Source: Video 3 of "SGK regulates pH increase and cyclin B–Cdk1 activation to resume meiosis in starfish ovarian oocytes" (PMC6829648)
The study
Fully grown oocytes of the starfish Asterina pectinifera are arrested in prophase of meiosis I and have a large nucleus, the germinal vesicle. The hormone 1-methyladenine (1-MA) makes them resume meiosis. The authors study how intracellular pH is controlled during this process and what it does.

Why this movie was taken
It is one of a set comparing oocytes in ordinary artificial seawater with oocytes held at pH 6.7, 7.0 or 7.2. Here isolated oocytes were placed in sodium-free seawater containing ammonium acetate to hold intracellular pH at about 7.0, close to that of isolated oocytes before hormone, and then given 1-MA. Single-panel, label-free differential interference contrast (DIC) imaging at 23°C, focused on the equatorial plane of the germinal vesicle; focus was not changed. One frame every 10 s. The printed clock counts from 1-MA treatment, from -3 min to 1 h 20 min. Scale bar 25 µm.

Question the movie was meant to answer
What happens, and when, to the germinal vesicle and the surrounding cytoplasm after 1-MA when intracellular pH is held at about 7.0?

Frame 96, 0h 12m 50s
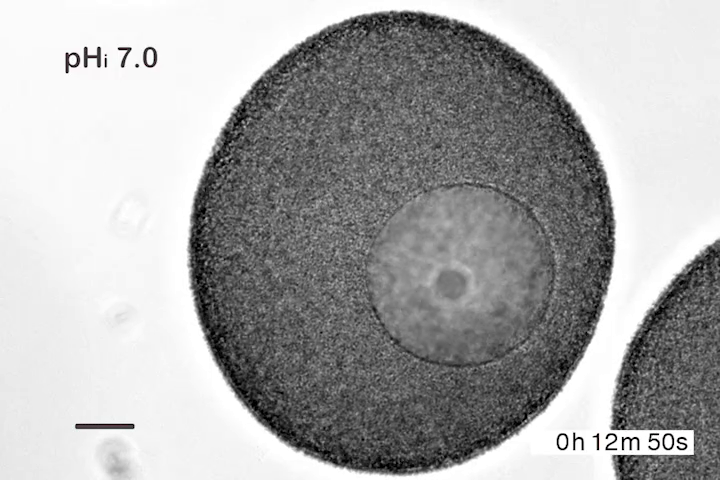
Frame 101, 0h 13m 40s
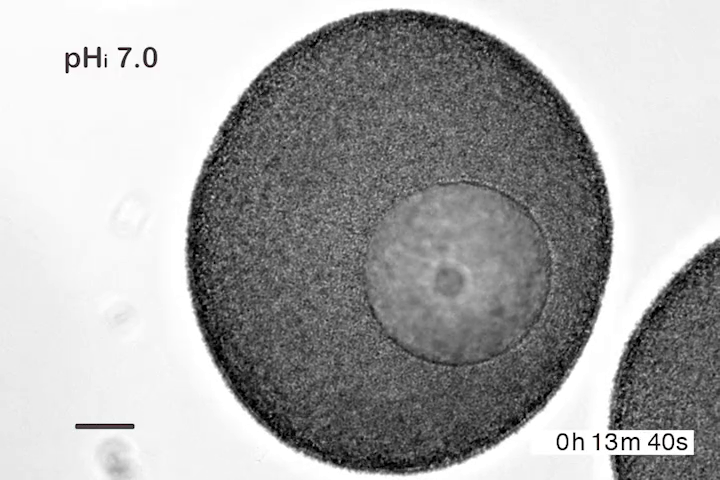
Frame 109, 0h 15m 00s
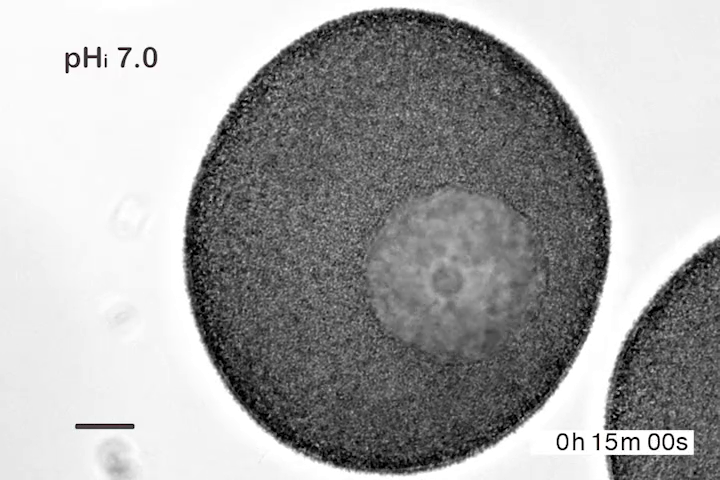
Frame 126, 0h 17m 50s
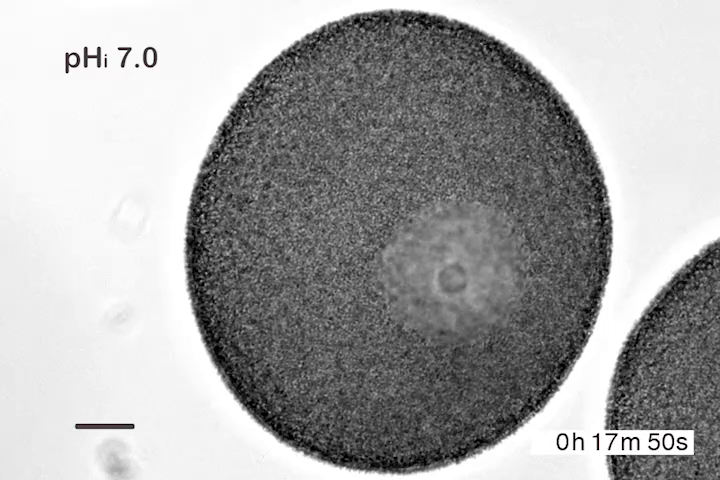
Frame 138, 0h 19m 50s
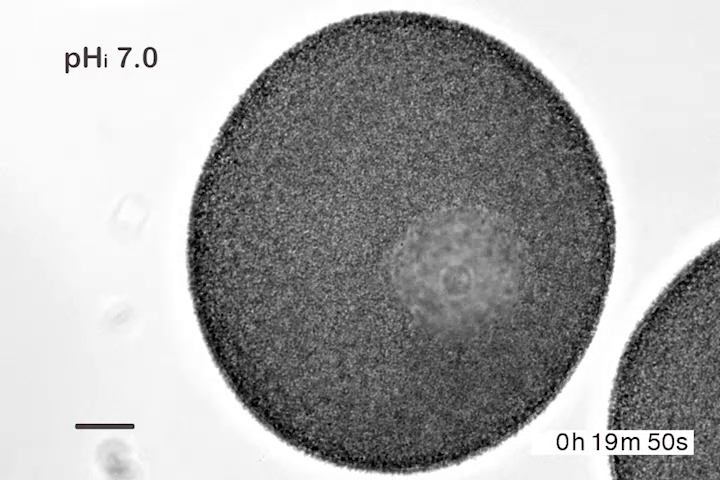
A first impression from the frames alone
Nucleolus loses its dark interior when the envelope fails but survives as a rimmed pale disc for about 12 min. Seen in frames: the nucleolus is dark and compact through 13 min 40 s and paler from 15 min. By 20-25 min it is a pale disc with a thin crisp rim and nearly unchanged size, and the rim then disappears between about 25 and 26.5 min. A droplet dissolving from its surface should shrink while staying dense. Here density goes first and boundary last. Inference: the interior exchanges or loses dense material quickly once cytoplasm reaches it, while a shell of different composition or a surrounding layer persists until a later step, perhaps one driven by Cdk1. Earlier notes found a shorter delay in the ordinary-seawater and pH 7.2 oocytes, so shell loss may be slowed by low pH.

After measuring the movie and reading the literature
Nucleolus pales at envelope breakdown, outline lasts longer
In three of three measurable starfish oocytes the nucleolus pales within about two minutes of nuclear envelope failure while its outline stays visible for 5 to 12 minutes, but the rim changes with focus and does not show that a separate shell exists.

What cannot be settled comes first. No nucleolar component is labelled and no z-stack covers the event, so composition, mechanism and the effect of pH are untested. Each condition is one oocyte.

What is seen: the starfish nucleolus loses its dark core soon after the nuclear envelope fails, while its outline stays longer. This holds in 3 of 3 measurable oocytes. Core and rim contrast reach half at 15.3 and 19.7 min at pH 7.0, 15.3 and 17.2 in seawater, 14.5 and 15.7 at pH 7.2. Where envelope loss was measurable, core fading starts with it (2 of 2). At pH 7.0 the edge stays above random nucleoplasm sites until 26-27 min, about 12 min after envelope failure.

The first description needs correction. In the pH 7.0 oocyte fitted radius falls from 6.4 to 4.9 um between 18 and 26 min. But defocus alone shifted the fitted radius of a simulated fixed sphere between 5.5 and 7.8 um, so only the last part is firm, and clear shrinkage occurs in 1 of 3; in seawater radius is constant, which favours the first reader. Its core hardly brightens while its surround darkens, but in the other two the core does brighten.

Is there a shell? Not shown. A uniform sphere simulated at the paper's aperture acquires a pale core, dark rim and bright fringe merely by losing absorption and index step. The pH 6.7 movie gives an experimental check: at two documented refocus times the nucleolus switches between blotchy disc and hollow ring in one frame step (2 of 2 examined). Against my reading, the simulation is brightfield with assumed values, and simulated shells can look similar. In the pH 7.0 movie texture is steady, so whole-oocyte defocus does not explain the paling.

My reading, about 60%: mixing with cytoplasm lowers the contrast of the whole nucleolus, by loss of material, denser surroundings or both; a weak residual body remains visible mainly by its edge. A true shell remains possible at about 17%.

Outline persistence is 4.5-5.5 min in seawater, 6.7-8.2 at pH 7.2 and 11.3-12.3 at pH 7.0. The order fits slowing by low pH, but with one oocyte each, and pH 6.7 unmeasurable, it is only a lead.

The paper's text returned nothing on the nucleolus. Fig. S3 shows it paler without comment; Figs 6 and 7 have no nucleolar label. A disassembling nucleolus after envelope breakdown is already labelled in PMC5788506. What is new is modest timing detail.

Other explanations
1. Compositional shell outlasting an emptied interior (about 17%). For: core fades before rim in 3 of 3; averaged patches show dark rim with pale core in 3 of 3; ASW radius is constant; simulated shell gives a similar look. Against: homogeneous sphere does too; ring appears and disappears with focus in Video 2; in Video 3 the dark rim flattens by about 20-23 min while the disc persists. Not excluded.
2. Index matching alone: nucleolus unchanged, surround densified by incoming cytoplasm (about 12% as sole cause of the early paling; likely contributes). For: Video 3 grey levels change mostly in the surround. Against: the core also brightens in Videos 1 and 4. Grey levels uncalibrated.
3. Nucleolar drift through focus (about 11%). For: focus strongly changes core, rim and fitted radius. Against: onset tied to envelope failure, steady texture in Video 3, radius later below the simulated focus range.
4. Separate question, low pH slows loss of the outline. Time after envelope failure: ASW 4.5-5.5 min, pH 7.2 6.7-8.2, pH 7.0 11.3-12.3, over three cut-offs. Order fits, but n=1 oocyte each, ASW differs in medium, granule invasion also differs, and pH 6.7 is unmeasurable. Untested.

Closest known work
Nearest: PMC5788506 (opened at matched passages; figures not viewed). Its live starfish oocyte figure labels the 'disassembling nucleolus' during chromosome congression after envelope breakdown, so a nucleolus outlasting the envelope here is known. Left as new: the core-before-rim timing in transmitted light and outline persistence across three conditions, one oocyte each.
PMC8823707 (opened at matched passages): chicken DT40 cells, pre-rRNA processing factors leave chromatin before RNA polymerase I. Same: ordered nucleolar loss. Differs: somatic, largely before envelope breakdown, proteomics.
PMC7028370 (opened at matched passages): envelope rupture gives rapid, complete mixing of cytoplasm and nucleoplasm; no nucleolus passage returned.
PMC6679011 (opened at matched passages): refractive index of HeLa nucleoli; no breakdown.
PMC7732746: not opened, abstract opening only. PMC6080919 and PMC7072822: opened, no nucleolus match.

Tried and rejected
Automatic tracking of Video 2 (failed; manual centres used). Automatic envelope line in Video 3 (too weak). My earlier claim of general dissolution by shrinkage (withdrawn: 1 of 3, and partly within the focus range). My earlier emphasis that only the surround changes (true of Video 3 only). Global defocus as sole cause in Video 3 (not supported). Shell as the necessary reading (not necessary; not excluded). Seven paper searches found no DIC account of this; older starfish work outside open access may exist.

